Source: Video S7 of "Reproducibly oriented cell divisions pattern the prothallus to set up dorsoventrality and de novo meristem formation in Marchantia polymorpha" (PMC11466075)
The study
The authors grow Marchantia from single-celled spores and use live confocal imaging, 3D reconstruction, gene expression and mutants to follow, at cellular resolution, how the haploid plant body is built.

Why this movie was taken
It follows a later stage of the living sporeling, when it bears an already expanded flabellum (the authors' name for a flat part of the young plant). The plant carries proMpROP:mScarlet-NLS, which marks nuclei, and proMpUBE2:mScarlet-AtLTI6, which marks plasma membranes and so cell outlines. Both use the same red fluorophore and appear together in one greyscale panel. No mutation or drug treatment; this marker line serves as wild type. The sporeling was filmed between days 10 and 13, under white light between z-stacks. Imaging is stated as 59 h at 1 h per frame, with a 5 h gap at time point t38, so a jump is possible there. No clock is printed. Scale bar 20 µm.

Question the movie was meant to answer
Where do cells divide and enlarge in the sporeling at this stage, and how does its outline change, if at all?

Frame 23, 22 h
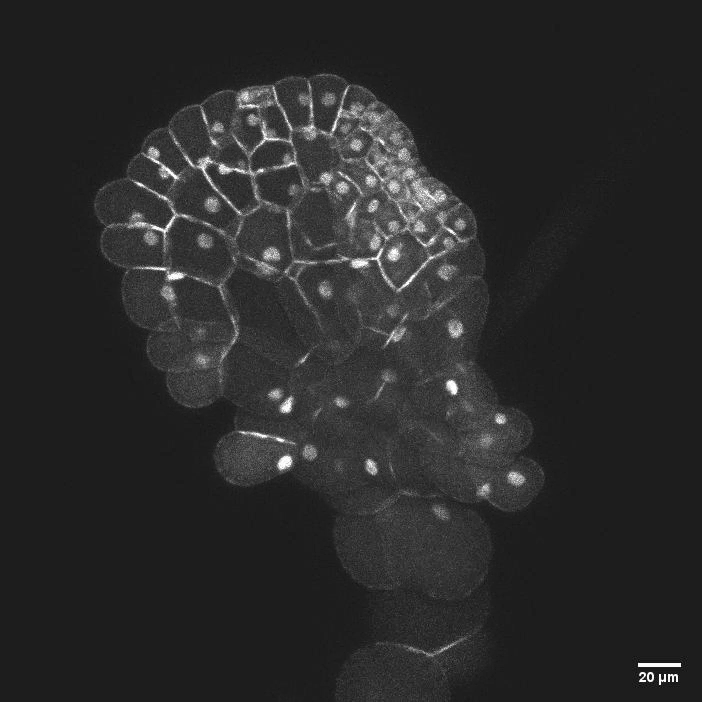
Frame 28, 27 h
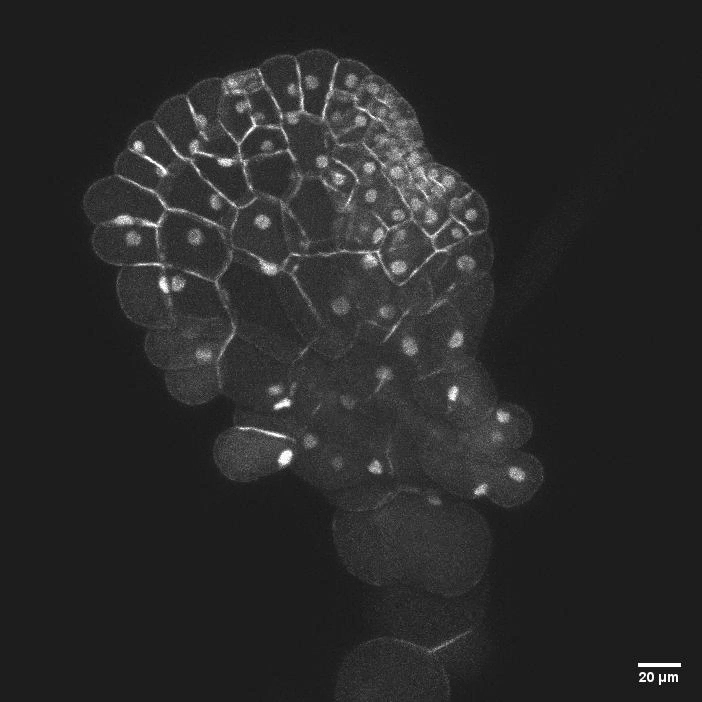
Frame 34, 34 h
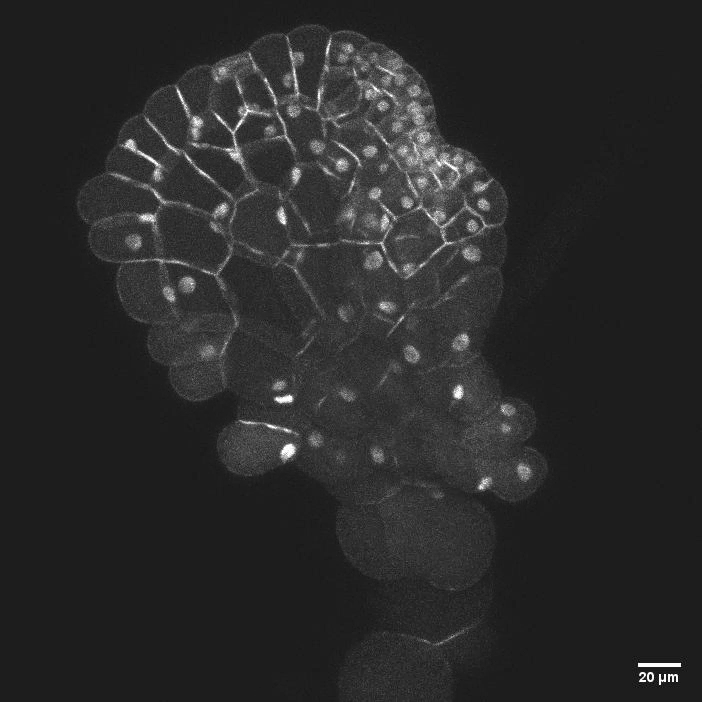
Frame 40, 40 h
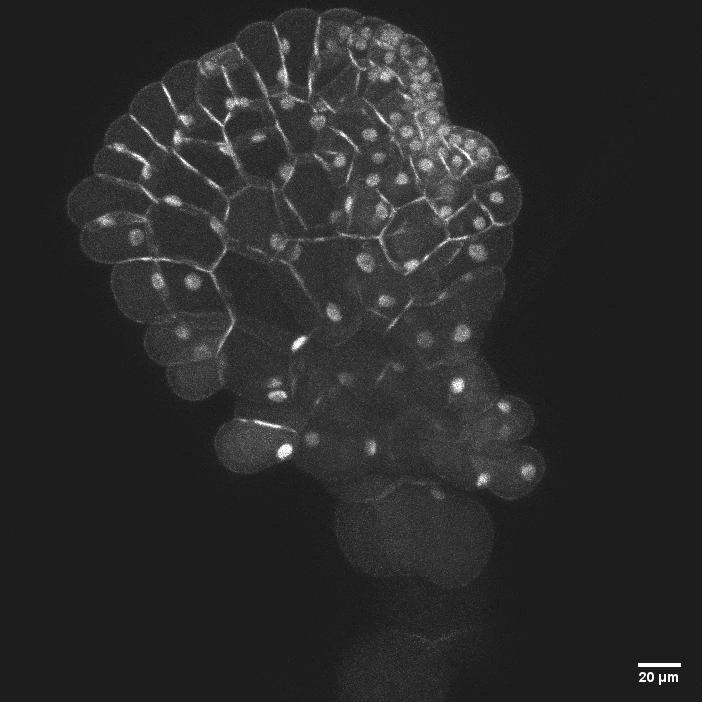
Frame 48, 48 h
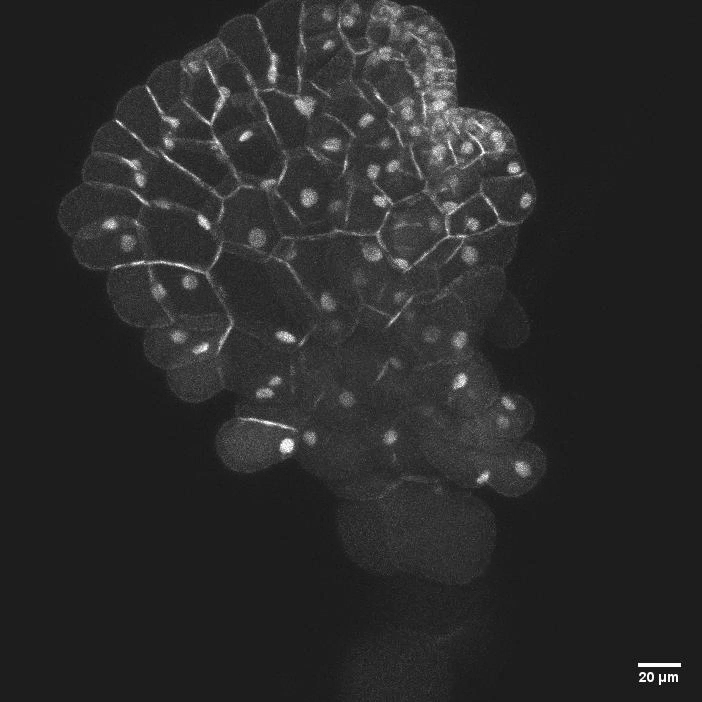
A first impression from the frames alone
Apparent sister cells re-enter mitosis nearly together about 11 h after their birth. Seen (notes): one nucleus is lost to diffuse signal at 33 h and two nuclei appear at 34 h. Both are lost together at 44 h, and about four nuclei and a bright wall follow by 45 h. Known: NLS reporters disperse when the nuclear envelope breaks down. Inference: a short cycle of about 11 h with sister synchrony, in cells outside the deepest part of the notch. This suggests that descendants undergo rapid paired amplifying divisions before enlarging. Crowding makes the lineage less certain than the mitoses.

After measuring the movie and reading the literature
Sister cells beside liverwort notch divide together
In a young liverwort, a cell beside the forming growth notch split in two and both daughters entered division in the same hourly picture 11 hours later, but this exact match was seen in only one of the two sister pairs that could be timed, so it is not a proven rule.

The decisive test, sister gaps against gaps between unrelated neighbours over many cells, could not be run: only two sister pairs could be timed, and just one of the two matched to the frame. The claim is held to that one family.

On the flank of the forming notch, one lobe cell has a legible history. Its nucleus is sharp to frame 32, dissolves at 33 and is replaced by two at 34. Both stay sharp to 43, both dissolve at 44, and at 45 four nuclei and a new bright wall fill the same outline. Core-over-ring contrast falls from 1.36 to 0.81 for the mother and from about 1.6 to 0.92 and 0.85 for the daughters, and a linker finds one track to 32 and two from 34 to 43. A check went against that number as sole proof: many other tracks end near these frames with similar drops at extrapolated positions, some merely lost by the linker. The pictures of doubled nuclei carry the confirmation. The paper itself treats nuclear-marker loss as predicting division.

The stated 5 h gap does not fall in this interval: tissue grows smoothly over 37-39 but jumps 5.5% with a restack at 21/22. Eleven frames are therefore about 11 h.

Other families limit the meaning. A second notch pair, less surely sisters, lost its parent at 37 and its daughters at 47 and 49. A third pair in the upper lobe, born in the same hour as ours, still shows both nuclei undivided at 48. So neither an 11 h cycle nor exact synchrony holds for every margin cell, and a margin-wide trigger at 44 is unlikely. In our lobe two granddaughters fade at 58-59 but no products are seen. Random phases give a same-frame match 9% of the time and a gap within two hours 45%, so chance remains. Cause, whether shared birth phase, size or coupling, is untested, and enlargement after these divisions was not measured.

The source figure for this movie places proliferative divisions in this domain, and the text describes flanking margin cells dividing and expanding; the passages read give no sister timing. The nearest opened study, in Arabidopsis, found 46 of 182 sister pairs synchronous. What remains new is a single hourly example beside a newly forming Marchantia notch: real, modest, and a new case of a known kind.

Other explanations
1) Chance match of unrelated phases: for an 11 h cycle, same frame P = 0.09, within 2 h P = 0.45; with 1 exact match in 2 timed pairs this is not excluded, about 22%. 2) Active sister coupling or a fixed paired programme: untested; the 2 h gap speaks against strict synchrony; about 8%. 3) Not sisters: about 8%, projection crowding. 4) Focus, drift or display artefact: about 3%; the signal refills as doubled nuclei with a new wall. 5) Interval stretched by the 5 h gap: about 4%, contradicted by the growth jump at 21/22. 6) A shared trigger (light, scan) at 33 and 44: not fully excluded. Another cell 90-100 pixels away divided at 33/34 too, and several tracks end at 32 and 43, but its two daughters did not divide at 44 or by 48, which argues against a margin-wide trigger.

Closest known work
Nearest: PMC5414177 (opened, passages): Arabidopsis shoot meristem, 182 sister pairs through a cycle, 46 synchronous at 8 h sampling, 125 asynchronous, larger birth-size differences in the asynchronous ones. Same: some sister pairs divide together. Left as new here: one hourly example, with an about 11 h cycle, in a Marchantia cell beside a forming notch. PMC11466075 (source, opened): synchronized first disc divisions, earlier stage. PMC9249879 (opened, passages): Ceratopteris lineage and division map at 6 h steps; no sister timing in the passages. PMC10095955 (opened, passages): fern apical cells; none in the passages. PMC13320805 and PMC13237563 (opened, passages): Marchantia notch and cell-cycle genes; none in the passages. PMC6446972 (not opened, search entry): division intervals in the Arabidopsis root.

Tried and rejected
Tests the claim needs. (a) Sister gaps against unrelated-neighbour gaps over many cells: could not be run; only 2 pairs timed, and the 15 automatic candidates are too ambiguous. (b) 3D stacks: not available. (c) Control for track ends: run, came out against contrast loss as a specific mitosis test. (d) Control for a shared trigger: run, the upper pair did not divide at 44. (e) Third round: two granddaughters (tracks from 45) fall to 1.27 then 1.12, and to 1.06, at 58-59, products not seen; the other two were too faint for the linker to follow past 49-50. Also: mother's birth undatable across the gap; blob counts contaminated by walls; linker failed twice before working; wrong paper id.

